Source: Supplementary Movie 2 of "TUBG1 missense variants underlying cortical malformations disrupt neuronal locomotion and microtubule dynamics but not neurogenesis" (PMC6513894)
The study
The authors examine how human missense variants of the γ-tubulin gene TUBG1, found in people with cortical malformations, act on the developing mouse cortex. They use in utero electroporation, a knock-in mouse and cultured cells.

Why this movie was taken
It is the wild-type TUBG1 condition in a set of slice recordings that also includes an empty vector and two variants. Neuronal precursors of Swiss mouse embryos were electroporated at E14.5 with wild-type human TUBG1 under the neuron-specific DCX promoter, plus a GFP reporter under the neuron-specific NeuroD promoter. Green therefore marks electroporated neurons; TUBG1 itself is not visible. Brain slices (300 µm) were cut at E16.5, cultured for about a day and filmed by confocal microscopy (25x objective), with 40 to 50 optical planes 0.5 µm apart every 30 min for 10 h. The file has 19 frames, a single panel, no printed clock or scale bar, and no labels giving the slice's orientation.

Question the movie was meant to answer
How do the shape and position of neurons expressing wild-type TUBG1 behave over the recording: do they move, how fast, and do they pause?

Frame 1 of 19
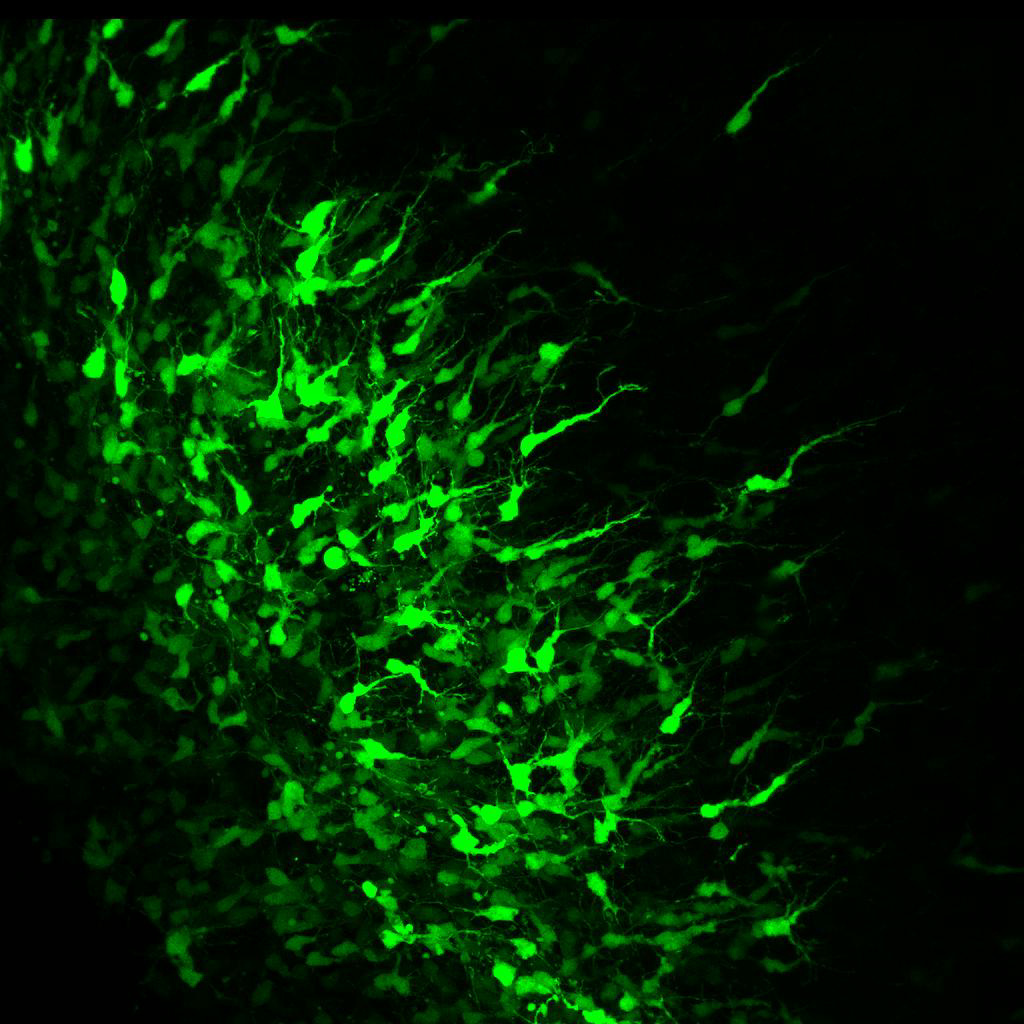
Newborn projection neurons are travelling from the germinal zone, where they were born, toward the surface of the embryonic cortex. In the developing cortex, such neurons first spend time as multipolar cells, then become bipolar and climb along radial glial fibres. The leading process extends, the centrosome advances into a swelling ahead of the soma, and dynein and actomyosin bring the nucleus up behind it, so movement comes in jumps separated by pauses. γ-Tubulin nucleates microtubules, largely at the centrosome, so its variants could disturb this coupling. Here the neurons carry extra wild-type TUBG1, so this recording tests whether the normal protein leaves locomotion intact; the GFP reports NeuroD promoter activity and fills the cells, but does not show TUBG1 or the centrosome.

At the start, most labelled neurons are still crowded in a deep band, probably the subventricular and intermediate zones, where several have short, branched processes in many directions. Ahead of them, sparser neurons have an elongated soma and one long leading process, sometimes branched at the tip. These processes share a direction, which I take to point toward the pia. A smooth, round cell beside fragments may be dying. Shape suggests migration, but speed and pauses need later frames.

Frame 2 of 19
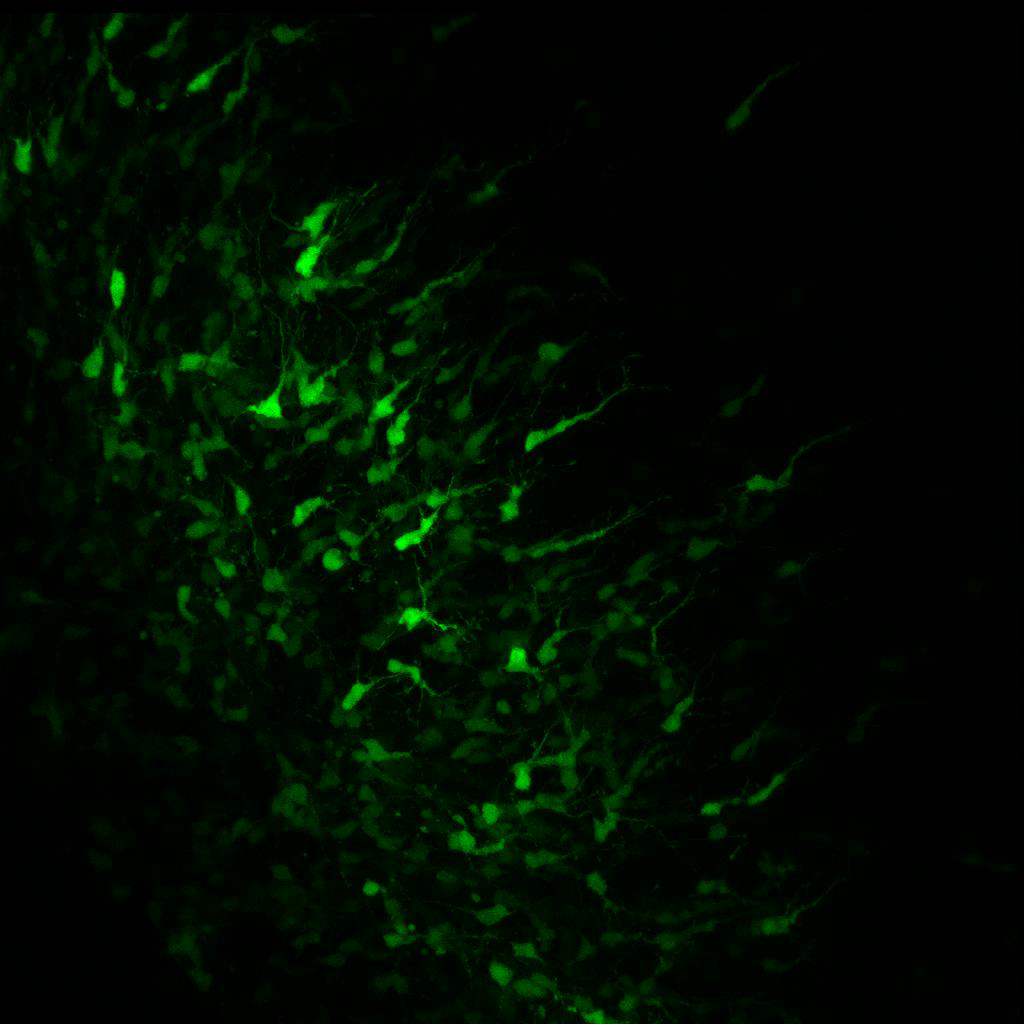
Over this first half hour the neurons mainly rework their processes while their somata stay almost in place. In the sparse group ahead of the deep band, two neurons push their leading processes a little further pia-ward: one now has a longer, forked tip and the other a longer fine tip, yet neither cell body has clearly followed. This fits the extension phase of saltatory migration, in which the tip explores before the nucleus is pulled up, but one interval cannot separate a pause from slow movement.

Within the deep band, a multipolar neuron shows a more distinct long, thin process pointing away from its other branches, probably a newly extended one, as expected of a cell still sampling directions. The smooth round cell has not moved or grown processes, which supports its being unhealthy.

The nearly field-wide dimming most likely reflects acquisition, not loss of NeuroD promoter activity, so thin tips that vanish need not have retracted.

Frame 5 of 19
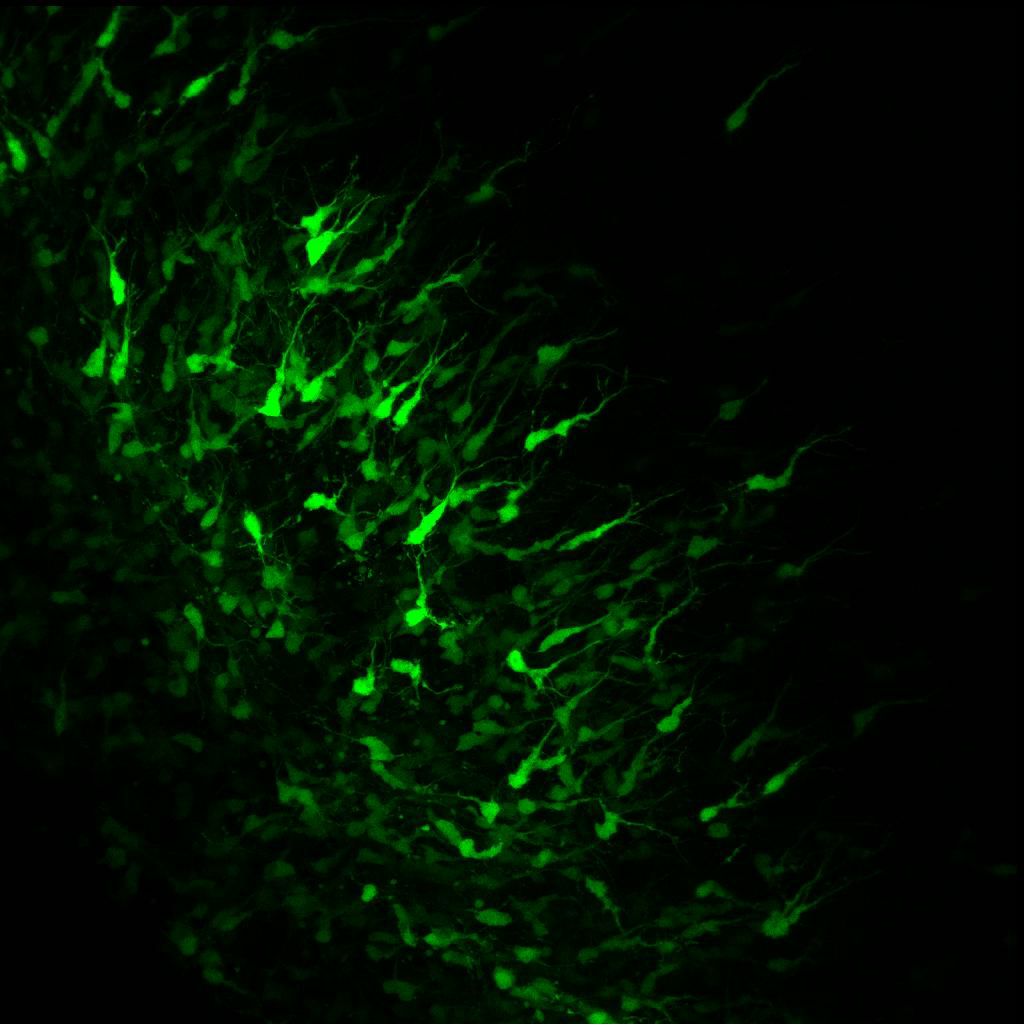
Over these 90 minutes, several deep-band neurons appear to be switching from sampling many directions to committing to one. A triangular, multipolar neuron has gathered its fine upward branches into one thick, tapering process, and a blocky neuron deeper down has grown a stout branched process. Such a multipolar-to-bipolar change probably means microtubules are being bundled into one dominant process, though neither the centrosome nor TUBG1 is visible. The multipolar neuron that had just extended a long process keeps and thickens it without moving its soma.

Movement remains uneven. Within the band, one of two neighbouring neurons advances its soma slightly behind a long leading process, while another neuron's soma steadily follows a process that points mostly sideways, tilted away from the pia. Multipolar neurons are known to wander sideways, up and down before they polarise (PMC4231986). Ahead of them, one stretched neuron draws up its rear in the first half hour, then holds; most other leading neurons keep their somata nearly in place while their tips re-branch, consistent with a pause.

The smooth round cell vanishes in the last interval, while the fragments that were already beside it remain; it probably died, although it could have left the imaged depth. The field-wide brightening suggests acquisition, so some thin processes may be newly detected rather than newly grown.

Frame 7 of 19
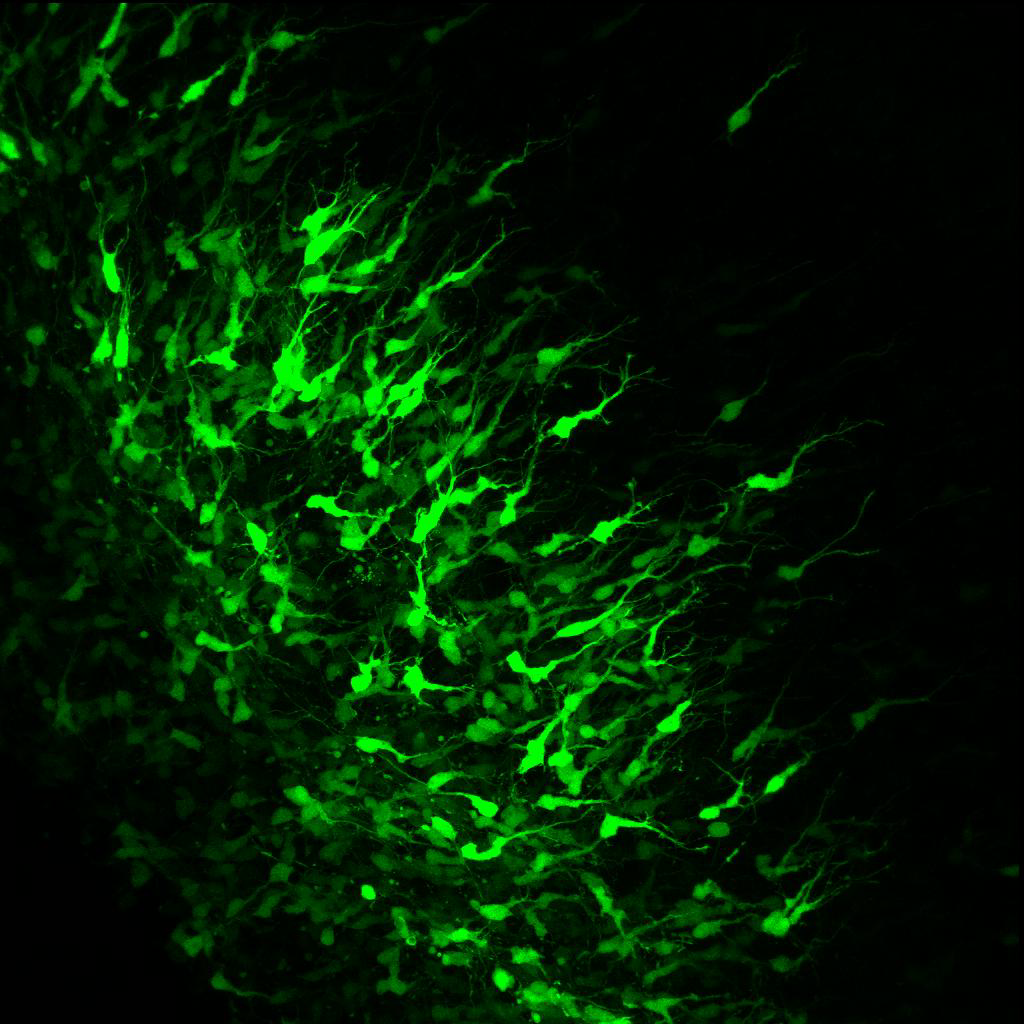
Individual neurons now show the two-stroke rhythm of saltatory migration, jumping at different times. Ahead of the deep band, one stretched, spindle-shaped neuron draws its soma forward into a compact body in the first half hour, then nearly stops in the second, its short leading process branched. A neighbour does the reverse: its soma creeps at first, then advances clearly behind a process that had already extended. This fits nuclear pulling by dynein and actomyosin, though those motors are not visible.

In the deep band, the blocky neuron keeps its soma in place while its process loses side branches and thickens at a bend, leaving one long process pointing pia-ward; it is probably settling its polarity, and the thick bend may be the kind of swelling that in other cortical neurons holds the centrosome and Golgi before the nucleus enters (PMC5532600). The neuron that had been drifting mainly sideways continues more slowly, and short branches begin to sprout around its soma.

The most advanced neurons barely shift their somata, extending their pause; one seems to lengthen a tip branch. The abrupt field-wide brightening suggests acquisition rather than more NeuroD activity, so faint branches may only be newly detected.

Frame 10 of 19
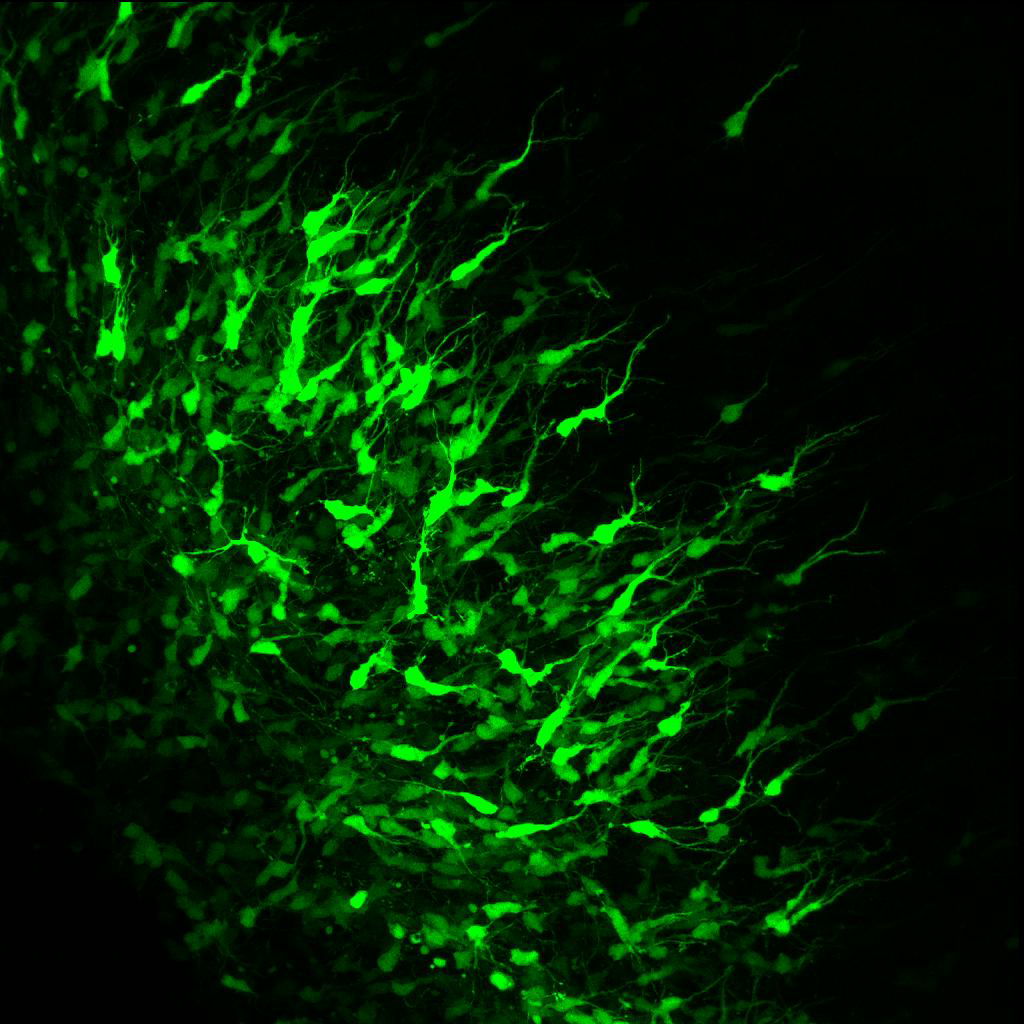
Several labelled neurons are now travelling pia-ward, while others nearby pause to settle their polarity. At the outer edge of the crowd, one elongated neuron pulls its soma up its leading process mainly in the first hour, then nearly stops; another keeps advancing through all three intervals. So jump and pause lengths differ between cells in the same tissue, as expected if each times its own nuclear pulling.

In the deep band, a spiky multipolar neuron loses its short branches and keeps one stout, tapering process, its soma barely moving: a clear step toward bipolar shape. The neuron that had been drifting sideways does the opposite: it nearly stops and grows long, branched processes in opposed directions, so it has probably given up its earlier course and is sampling again. Ahead, a paused neuron draws one branch of its fanned tip out into a longer leading process while keeping shorter side branches, probably by stabilising that branch.

The most advanced neurons remain almost stationary. Their long pause could reflect normal waiting or slice conditions; this recording alone cannot tie it to TUBG1.

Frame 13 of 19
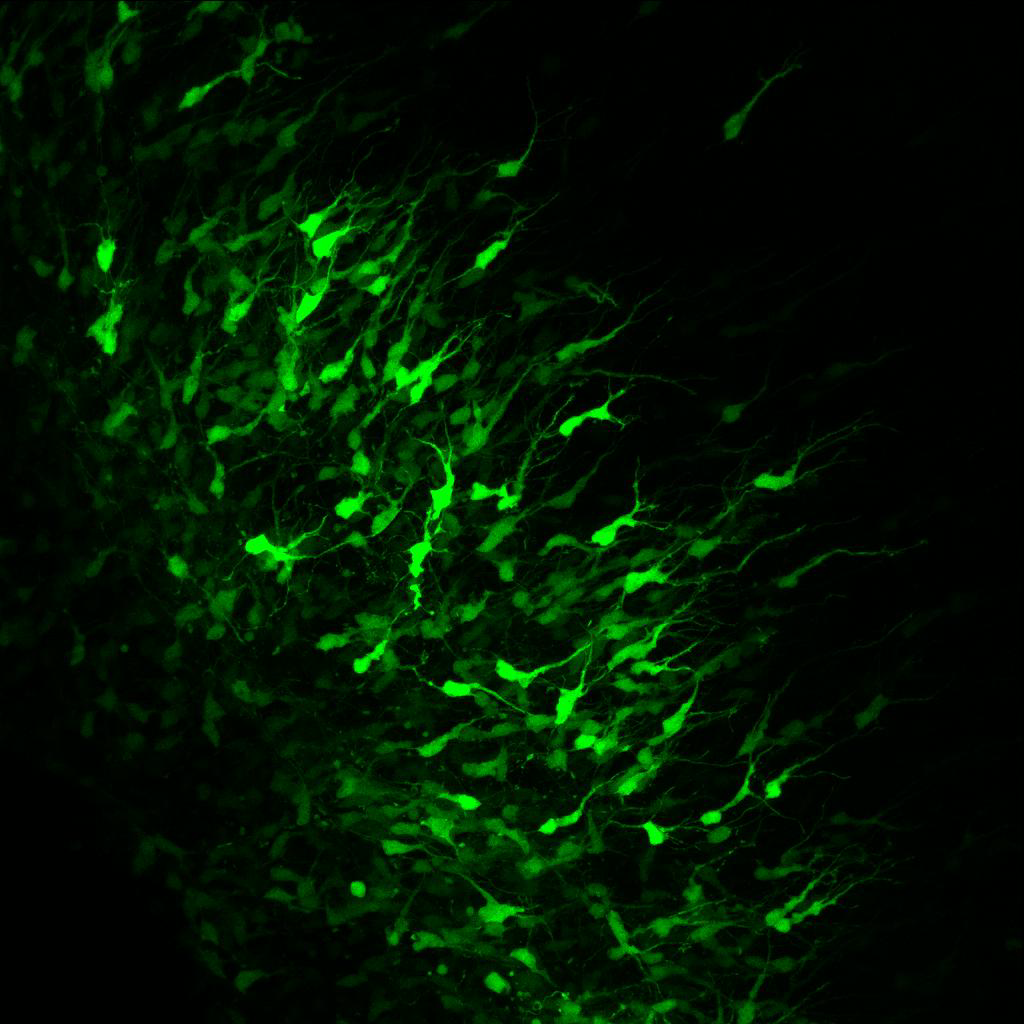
Neuronal precursors here decide between processes before committing their somata, while others are already in the pulling phase. In the deep band, the neuron with opposed processes first bristles with short branches, then withdraws those facing away from the pia; by the last half hour its soma is blocky but still almost in place, and its branches fan pia-ward. It has probably gained polarity, but not yet migrated. The neuron that had earlier kept a single stout process now follows it, its soma moving about one body length, mainly in the second and third half hours, and drawing out a thin trailing process.

Nearby, the neuron that had built a long process hours before its soma moved now hauls the soma up it, in a small step first and a much larger one in the last half hour, leaving a ragged, beaded tail, which suggests contraction and slow detachment at the rear. At the outer edge, one neuron advances in modest steps throughout, whereas its neighbour waits for an hour and then jumps, becoming compact.

Farther ahead, one paused neuron turns a forked tip into a single, longer process without moving its soma, while another's long leading process thins to a faint thread beyond a stubby fork. So a pause includes active remodelling. The final dimming is probably acquisition, making the loss of fine tips uncertain.

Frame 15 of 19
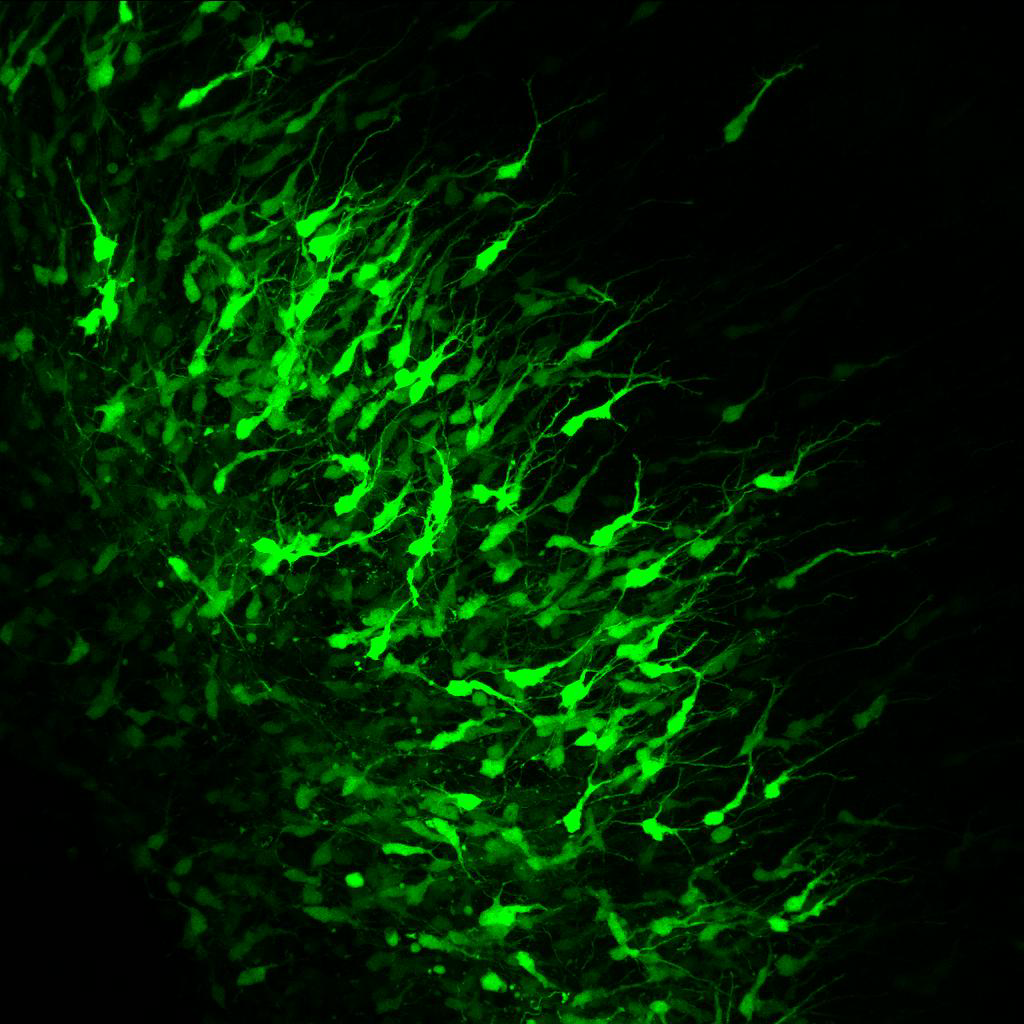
Several neurons that had been sorting out their polarity now commit to one leading process, while somal jumps continue elsewhere. In the deep band, the neuron whose branches had fanned pia-ward thickens and lengthens one of them in the first half hour; its soma then edges toward it, with short side branches remaining. Probably microtubules and membrane traffic are being channelled into that branch, which could later guide the nucleus. Deeper still, a neuron bearing short apical branches replaces them with one long, straight process, its soma barely advancing.

At the outer edge, one neuron holds still, then jumps up its process in the second half hour, while its neighbour creeps steadily. The neuron with the beaded tail has slowed, so its pull is ending, but the tail itself stays attached.

Farther ahead, the neuron whose long process had thinned beyond a stubby fork now carries a thick, longer process on a slightly different line, with short side branches. It has probably switched support from one branch to another; because a faint thread persisted and brightness changed, complete withdrawal and regrowth is not shown. The most advanced somata remain paused, though one lengthens a tip branch. The last brightening is probably acquisition.

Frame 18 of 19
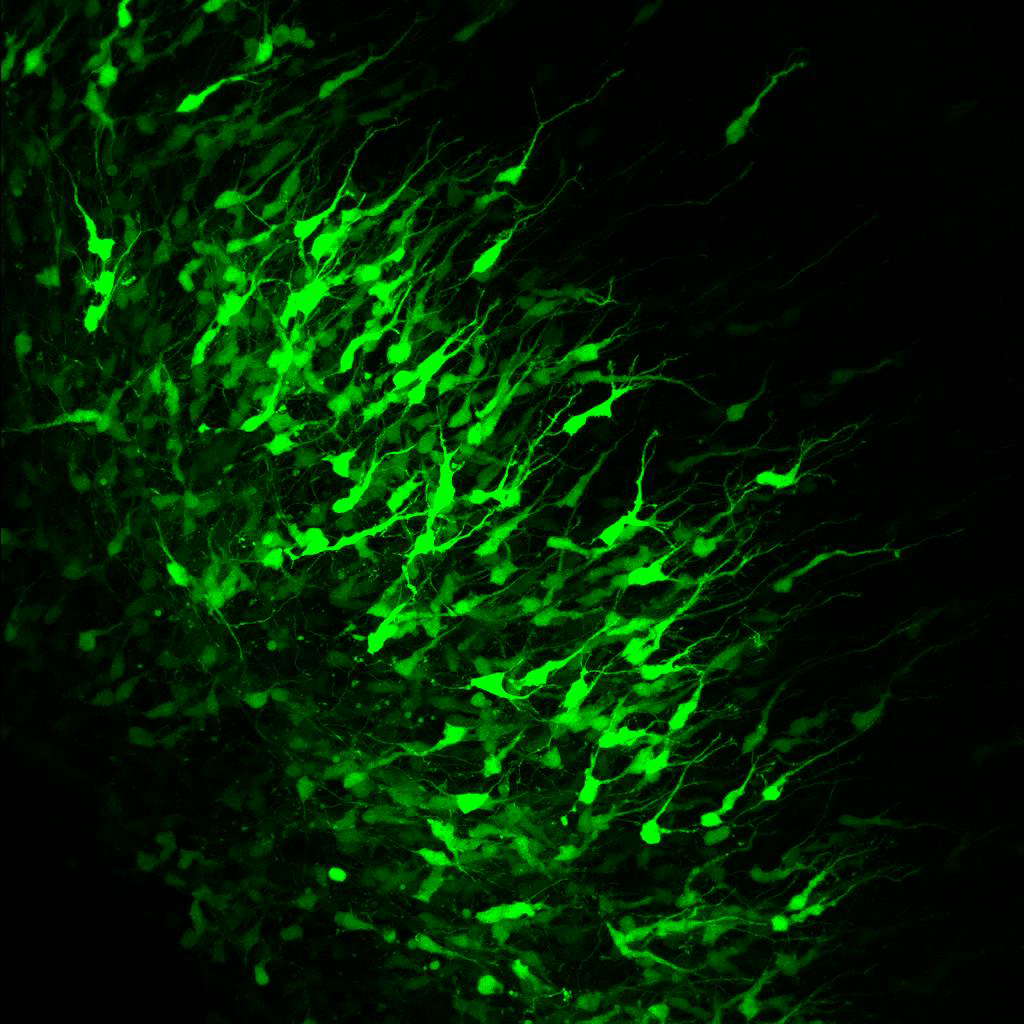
The neuronal precursors that had committed to one leading process now begin moving their somata along it. In the deep band, the neuron that had thickened one pia-ward branch loses most side branches and stretches into a spindle, its soma entering the process mainly in the first half hour. Polarity thus precedes displacement, probably because the dominant process provides the track for nuclear pulling.

Nearer the outer edge, one neuron advances during the first hour, then stops; a small remnant stays where its rear had been, suggesting that part of its trailing process detached. Another does the reverse, creeping for an hour before its soma jumps in the last half hour and becomes triangular, behind a process that curves off the radial path.

The neuron with the beaded tail has stopped and appears to grow a new pia-ward process. Ahead, a forked neuron lengthens one branch over a stationary soma, and the most advanced somata remain paused.

